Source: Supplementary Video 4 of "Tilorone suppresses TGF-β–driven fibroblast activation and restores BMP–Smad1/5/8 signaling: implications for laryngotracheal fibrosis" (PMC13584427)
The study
The authors use MRC-5 human fetal lung-derived fibroblasts as a culture model relevant to laryngotracheal fibrosis. They test how the small molecule tilorone dihydrochloride acts on cells exposed to the profibrotic cytokine TGF-β, looking at signalling, gene expression, movement and matrix stiffness.

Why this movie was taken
It is the co-treated condition (TGF-β plus 20 nM tilorone) of a random migration assay; companion videos show control, tilorone-only and TGF-β-only cells. Cells were in serum-reduced medium (2% FBS), with treatment lasting 90 h including the 18 h of imaging. Single greyscale panel: nuclei stained with Hoechst 33342 appear bright; cell bodies are not labelled. Nuclei were tracked manually; the coloured squares and dotted trails are probably tracking marks, but the caption does not explain them. Operetta high-content imaging system, 20× objective, one image every 20 min for 18 h at 37 °C. Printed labels give time ranges in hours (e.g. 1–3 h), not exact frame times. No scale bar visible.

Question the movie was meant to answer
How far, how fast and along what paths do individual fibroblasts move under this combined treatment?

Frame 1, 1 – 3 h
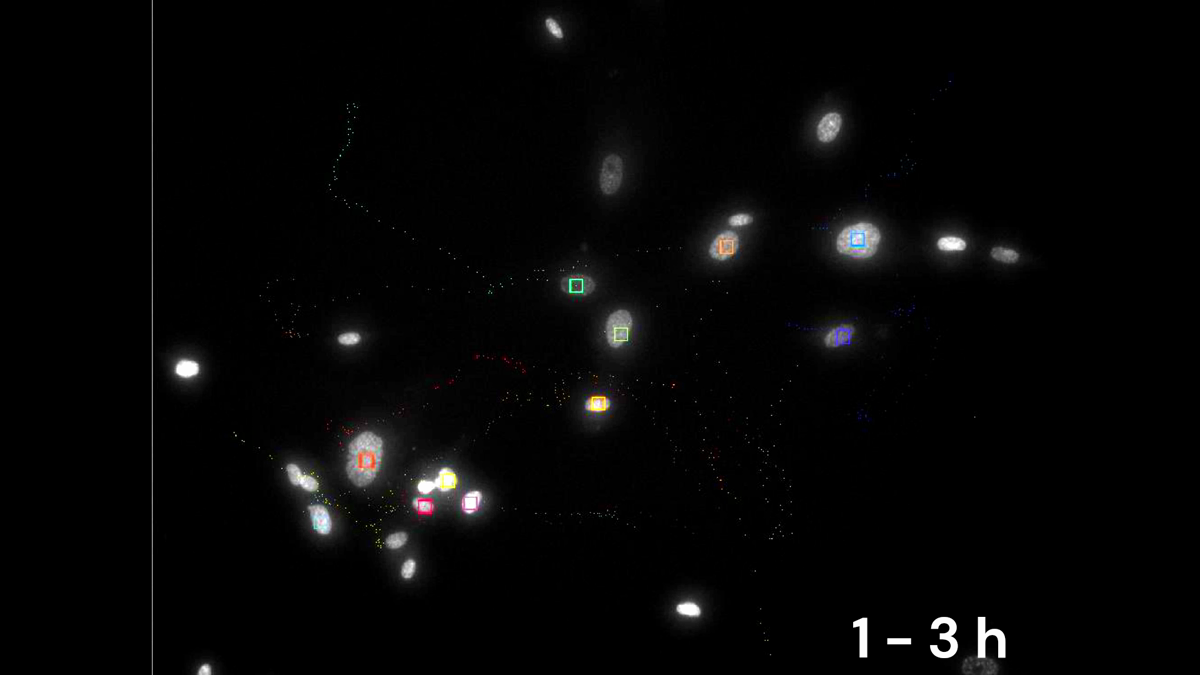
These are MRC-5 human fetal lung fibroblasts, crawling cells that make and remodel connective tissue. To move, a fibroblast extends an actin-driven front, grips the substrate through integrin adhesions and contracts its rear with myosin, and cytoskeletal links carry the nucleus along. Hoechst labels only DNA, so each nucleus stands in for its unseen cell body. In fibroblasts generally, TGF-β acts through SMAD2/3 and other pathways to promote stress fibres, stronger adhesion and matrix production, which can alter motility. Tilorone has been reported elsewhere to have antifibrotic activity; here the question is how cells move when both are present.

By now the cells have probably had about 72 h of treatment, so the movie samples an established response rather than its onset. The population is sparse, leaving most cells room to wander, though several nuclei sit close together in one loose group. Nuclear form varies widely. Large, dim, oval nuclei with speckled chromatin suggest well-spread, flattened cells, whereas small, very bright ones have compact DNA and may belong to rounded, dividing or dying cells. Ploidy or cell-cycle stage could also contribute. One frame cannot show movement, and the dotted trails already present are probably tracking overlays, so speed and persistence remain to be seen.

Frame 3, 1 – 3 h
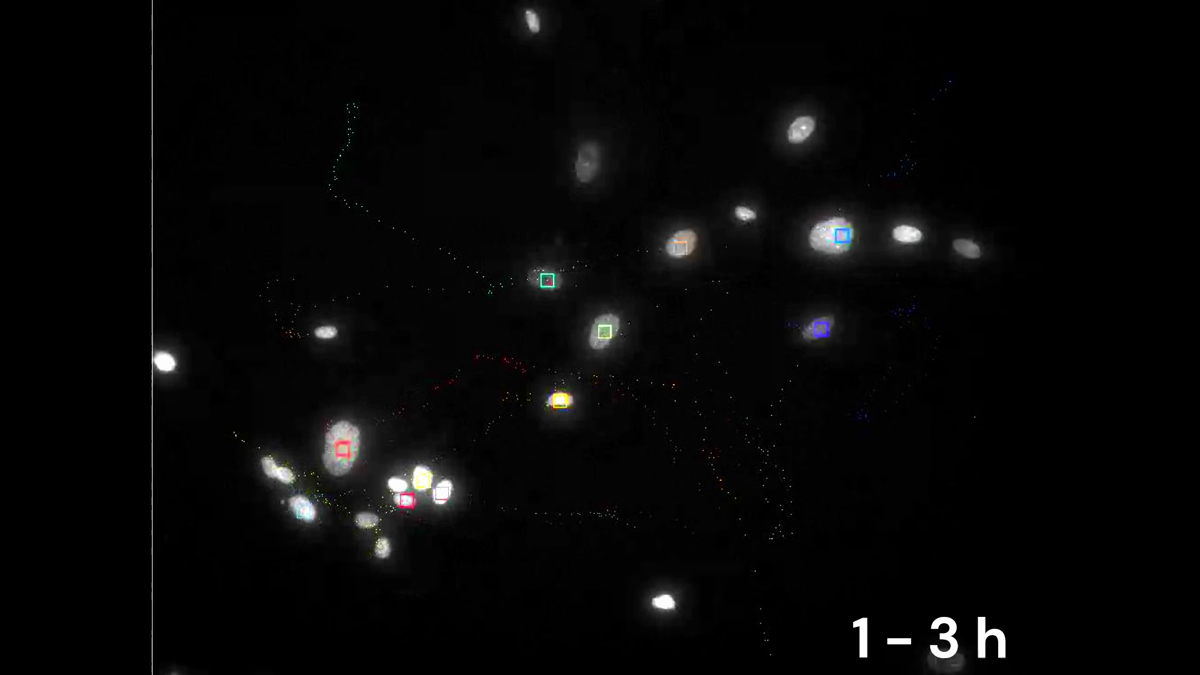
The fibroblasts are crawling independently. Nearly every nucleus has shifted the same way by about the same amount, even isolated ones, so most of that common displacement is probably stage drift and only movement relative to neighbours counts as migration.

By that measure, a large oval nucleus and the small one beside it have moved apart, opening a gap longer than either nucleus. This suggests two cells pulling away in opposite directions, perhaps through contact inhibition of locomotion, though unseen cell edges leave chance open. Two nuclei below the loose group advanced together toward it, while several isolated cells hardly moved. One oval nucleus also turned its long axis, probably as its cell's actin forces reoriented.

The compact, bright nuclei neither divide nor fragment. One of them moved modestly relative to its neighbours, which argues mildly against its being a dying cell. Even under the same TGF-β plus tilorone treatment, motility differs from cell to cell.

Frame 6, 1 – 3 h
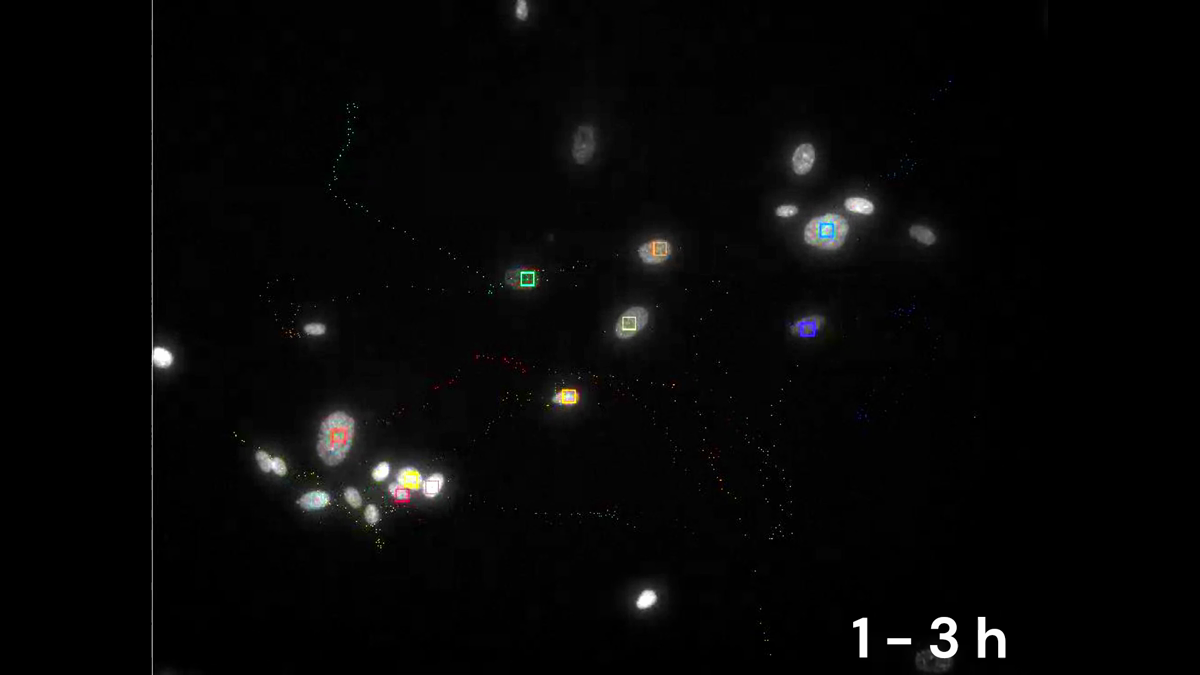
Several fibroblasts now converge on one cell while that cell barely moves. Around the largest nucleus on the sparse side, a small compact nucleus, a brighter elongated one and an oval one close in from three sides, and a fourth follows behind. Because they travel in different directions, drift cannot explain this. The small nucleus covers most of its path early, then slows beside the large one, perhaps because the cells have touched. Attraction by a secreted cue, pulling through contacts or chance crossing are all possible; with cell edges unseen, the movie cannot tell. Approach this close shows that separation after meeting is not a general rule here.

The two nuclei below the loose group keep advancing toward it, evidence of short-term persistence, probably from stable front–rear polarity. Elsewhere two oval nuclei move in opposite directions, so no shared direction guides the population. The small nucleus's rapid travel also suggests that some compact nuclei belong to living, motile cells.

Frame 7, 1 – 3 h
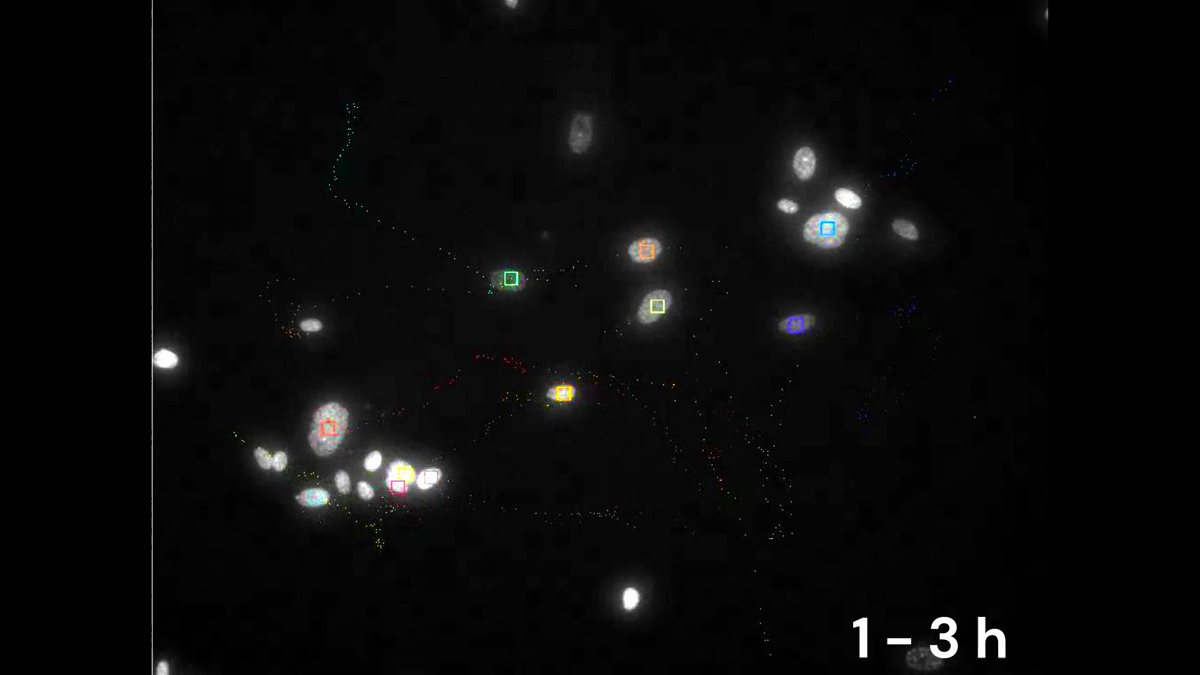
The fibroblasts keep moving along individual paths, and the gathering around the largest nucleus persists. The trailing fourth cell makes the clearest approach, while the small nucleus stays close and the elongated one turns as it edges around its neighbour. That turning would fit a cell realigning its actin cytoskeleton near another cell, but contact itself remains unseen.

In the loose group, two adjoining nuclei now overlap more and merge into one bright outline. Their cells are probably sliding over or under each other, so their Hoechst signals add together; nuclear fusion or chromatin condensation need not be involved. The two nuclei below have now moved in among the group, the lower one travelling farther, which extends their persistent run.

Near the centre, one oval nucleus moves against the prevailing displacement and closes on its oval neighbour, confirming active migration. The isolated compact nucleus near the bottom also shifts and reorients without fragmenting, consistent with a living cell.

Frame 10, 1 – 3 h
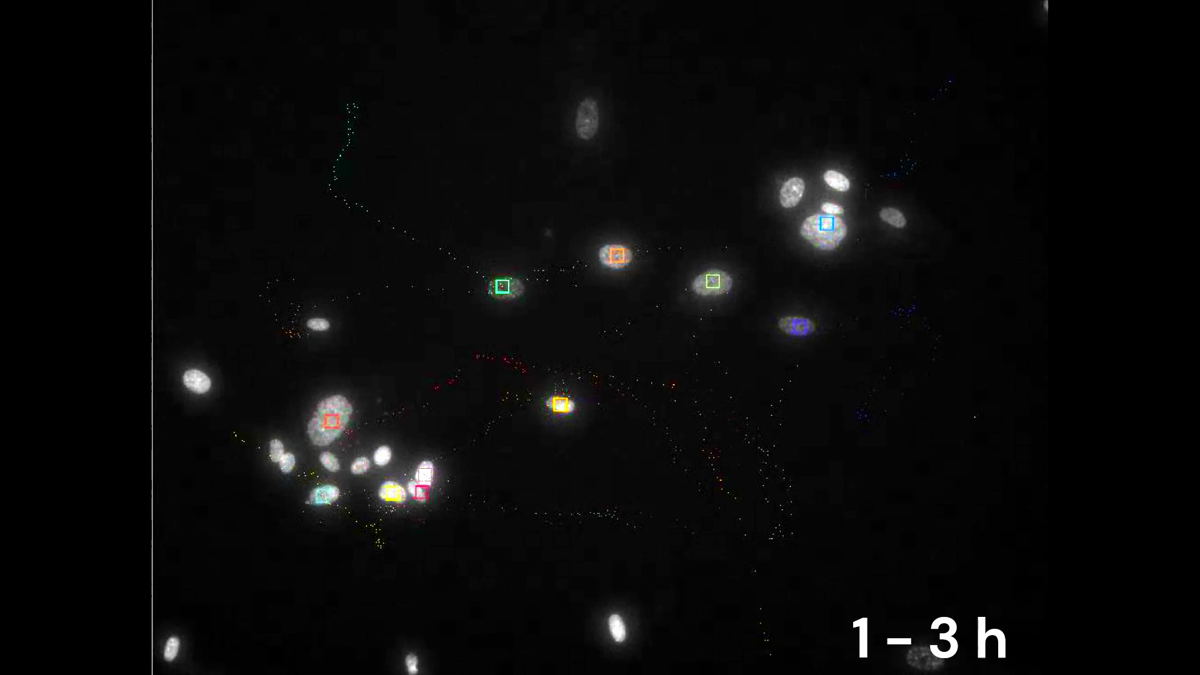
Two central fibroblasts that had approached each other now separate. The lower nucleus makes the longer run, its long axis swinging into line with its travel, while its partner retreats the opposite way. This sequence fits contact inhibition of locomotion, in which touching cells collapse the contacting front and repolarise, but unseen cell edges leave independent turning possible. Many nuclei move in different directions, and the dim one in the lower corner hardly shifts, so drift explains little here.

Beside the largest nucleus, the small one moves in until it abuts it and looks narrower, perhaps squeezed or turned. The oval cell follows behind while the elongated one backs off, so the gathering is being rearranged.

In the loose group, the merged bright outline resolves: one nucleus leaves its partner and overlaps the next, supporting cells sliding past each other rather than fusion. At the left edge, a compact nucleus moves inward, becoming larger, dimmer and speckled, probably flattening as its cell spreads.

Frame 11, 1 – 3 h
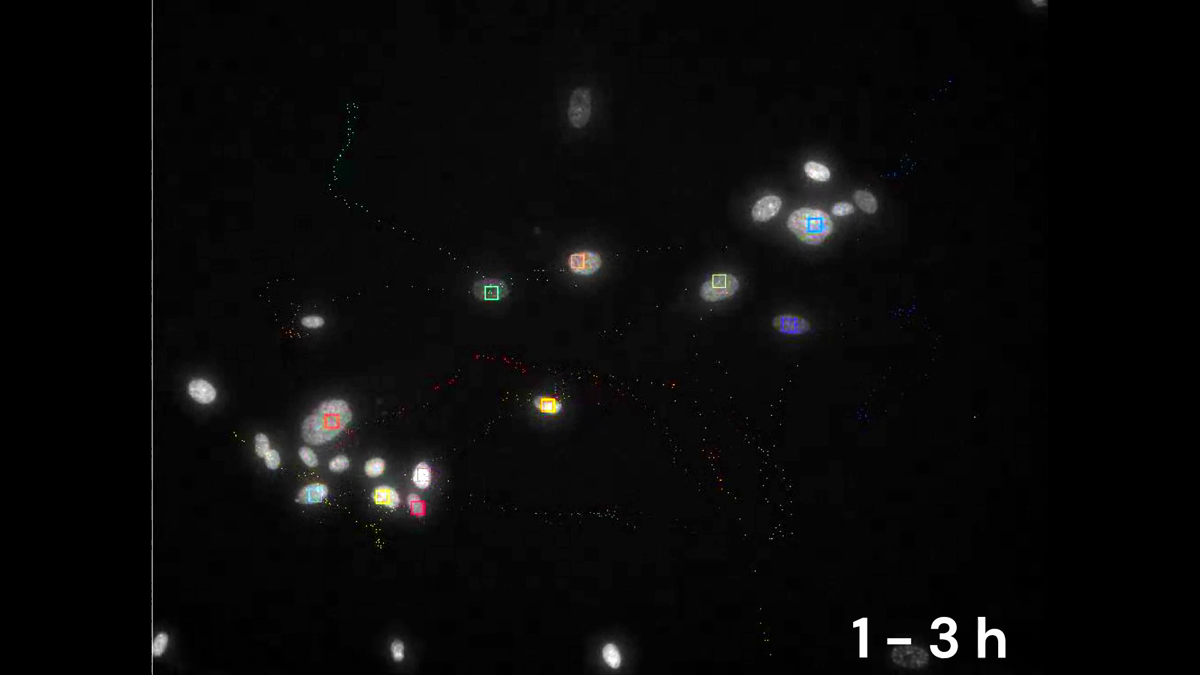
The two central fibroblasts keep separating after their encounter. The one that retreated now makes the longer run, bringing it closer to the dim-nucleus cell beyond it, while its partner advances only slightly the other way and tilts its nucleus. Continued travel after parting fits a rebuilt front–rear polarity and strengthens the case for contact inhibition, although touching cell edges remain unseen.

Around the largest nucleus, which does little beyond the modest common shift, the small nucleus slides along its margin to the far side, moving against its neighbours. It becomes broader and dimmer, so its narrow, bright form was temporary, probably from tilting or compression beside the large nucleus. The dim oval nucleus on that flank moves in toward it, while another oval nucleus moves along the opposite flank. The cells are exchanging neighbours rather than forming a fixed cluster.

In the loose group, the remaining overlapping pair parts to leave two distinct nuclei, further evidence against fusion.

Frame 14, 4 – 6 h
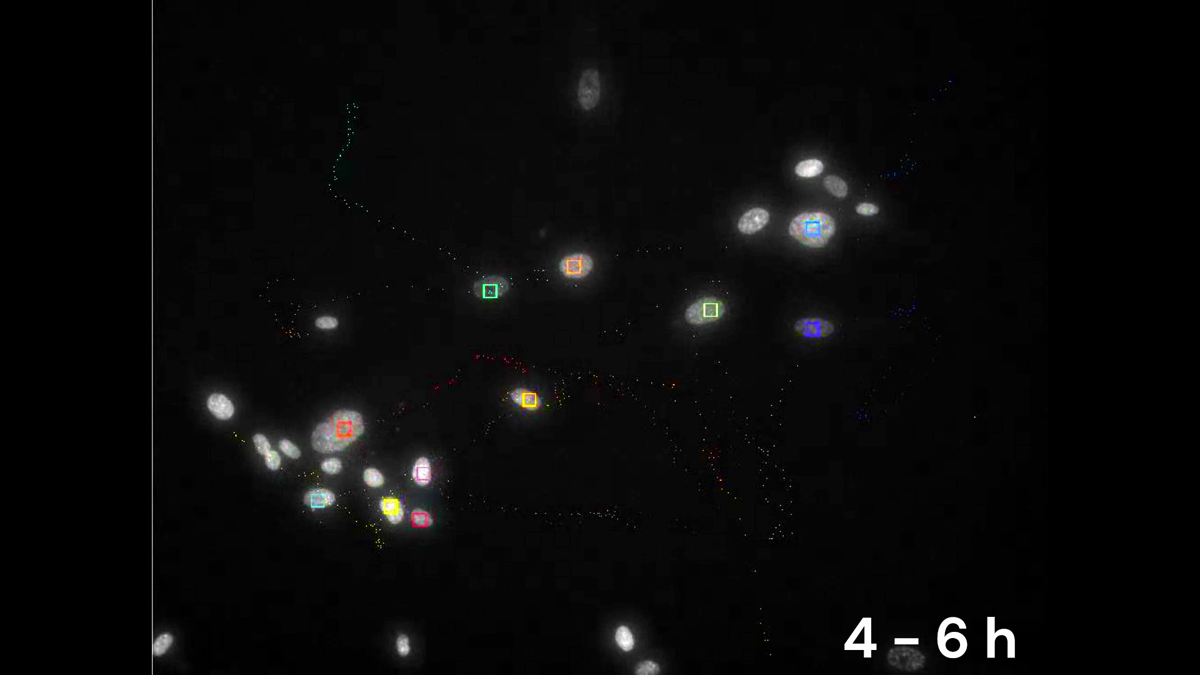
The fibroblasts go on trading neighbours, and the gathering around the largest nucleus loosens while that nucleus barely moves. The dim oval cell slips past the small one, first drawing level and then continuing toward the bright nucleus at the group's far side, while the small nucleus moves out and becomes elongated. The two have swapped places, so their cells can probably slide past or over each other. The oval cell on the opposite flank also pulls away, which argues against stable adhesion.

Nearby, an oval nucleus and its narrower neighbour run in opposite directions. They began well apart, so this need not be contact inhibition.

At the loose group, the bright cell at its outer edge keeps advancing inward, while one small nucleus heads the other way toward an adjoining pair that stays together. A compact central nucleus lingers, then moves off, becoming longer and dimmer, perhaps as its cell flattens and polarises. The extra nucleus at the lower edge entered from outside the field, so it is not evidence of division.

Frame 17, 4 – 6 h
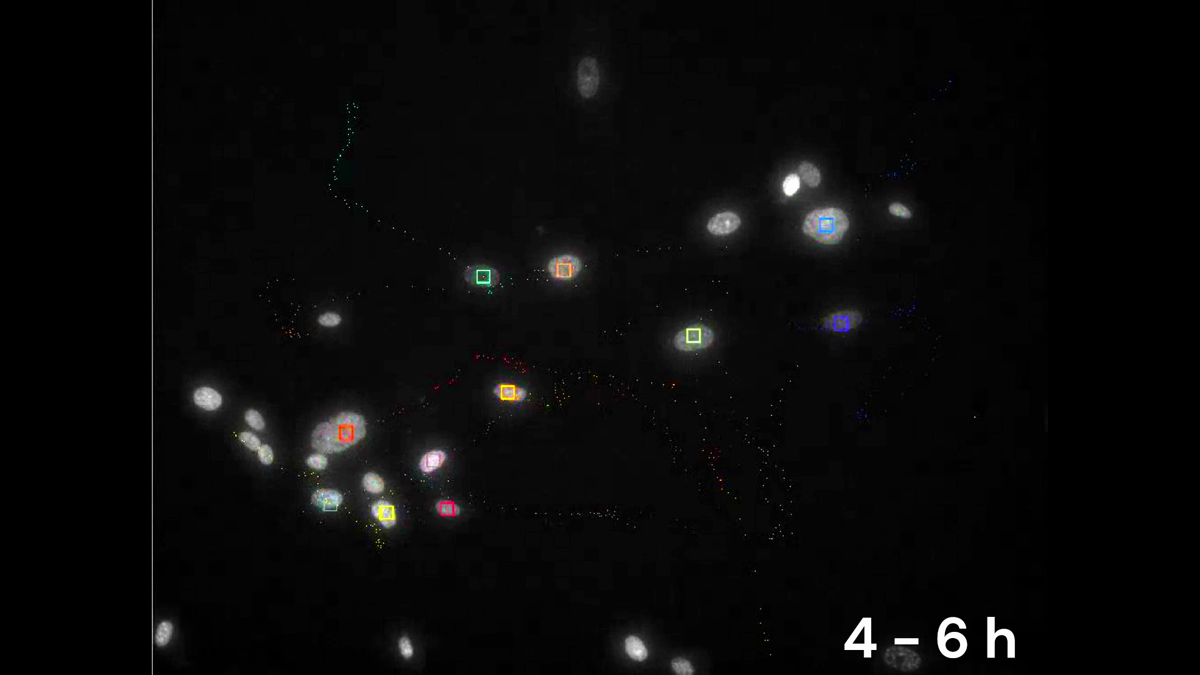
The fibroblasts keep dispersing from their meeting places, and the group around the largest nucleus opens further. The small nucleus moves out on one side and an oval nucleus withdraws on the other, while the largest nucleus shifts only slightly. The dim oval cell finishes crossing the group with a fast late step, coming alongside the bright nucleus. As it arrives, that bright nucleus swings its long axis and becomes smaller and brighter. Tilting or squeezing by the neighbouring cell, or early rounding and chromatin condensation before mitosis, could each do this; no separated chromosome sets are visible, so division is unproven.

The oval and narrower nuclei that were already running apart continue to do so, showing directional persistence without evident contact at the start of the run.

In the loose group, one small nucleus slides up along the flank of the adjoining pair and comes clear beyond one end of it, while the pair shifts together, perhaps still attached. Two cells on the opposite edge move outward, yet the large nucleus between stays put, again showing how unequal motility is.

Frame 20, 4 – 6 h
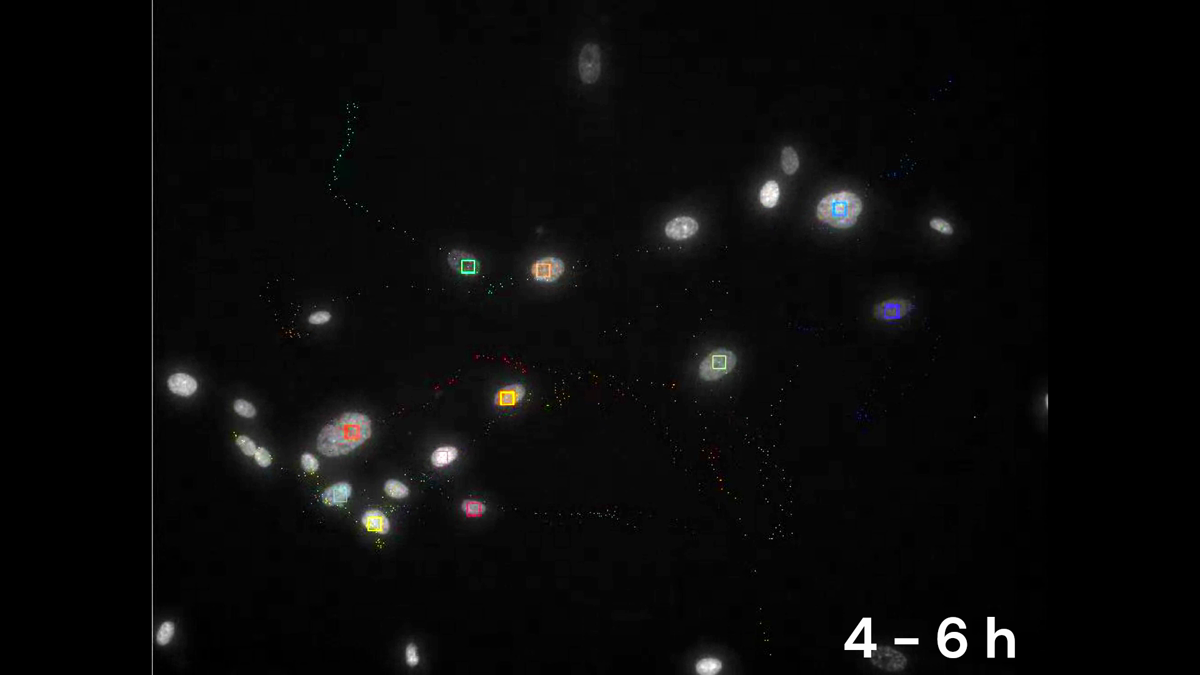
The gathering around the largest nucleus on the sparse side is breaking up as its cells leave in different directions. The bright nucleus parts from the dim oval one and, once clear, becomes larger, dimmer and speckled again. That reversal argues against the mitotic onset I raised last time and favours temporary squeezing or tilting beside its neighbour. The small nucleus and the oval one on the opposite flank keep running outward, extending their persistent paths, while the largest nucleus shifts modestly.

The narrow nucleus below also keeps its heading and covers more ground late. Its former opposite, the oval nucleus, now veers away from the central cells while its long axis swings across its path, so nuclear orientation is not a reliable guide to travel direction.

In the loose group, two neighbouring nuclei separate and a cell at the outer edge moves off, but the adjoining pair stays together and the large nucleus barely moves. Losses and arrivals at the field edges reflect migration, not death or division.

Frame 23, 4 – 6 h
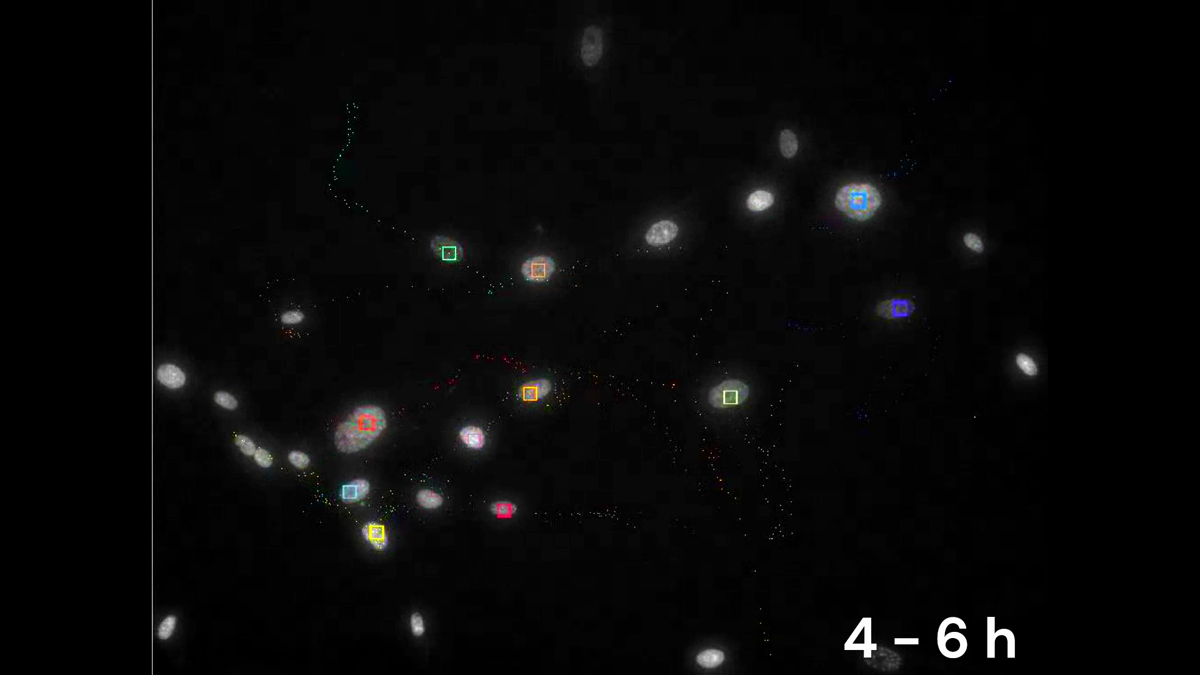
The loose group of fibroblasts is spreading outward. Four cells on its inner flank run toward the open centre, each nucleus covering about its own length or more, while several on the outer flank edge the opposite way. These opposing directions rule out drift as the main cause. The pattern fits contact inhibition, with cells polarising toward free space, although independent wandering could also open the group.

One adjoining pair stays in place as its neighbours leave. Having moved together before, these nuclei may belong to strongly attached cells, recent daughters or one binucleate cell; without cell edges, the movie cannot decide.

Both large nuclei, nearly stationary until now, shift noticeably, so their cells are slow or intermittent movers rather than immobile. On the sparse side, two nuclei lying close together part. The brighter one swings its long axis toward its new heading and becomes rounder, probably as its cell repolarises and squeezing or tilting eases. No nucleus divides or fragments.

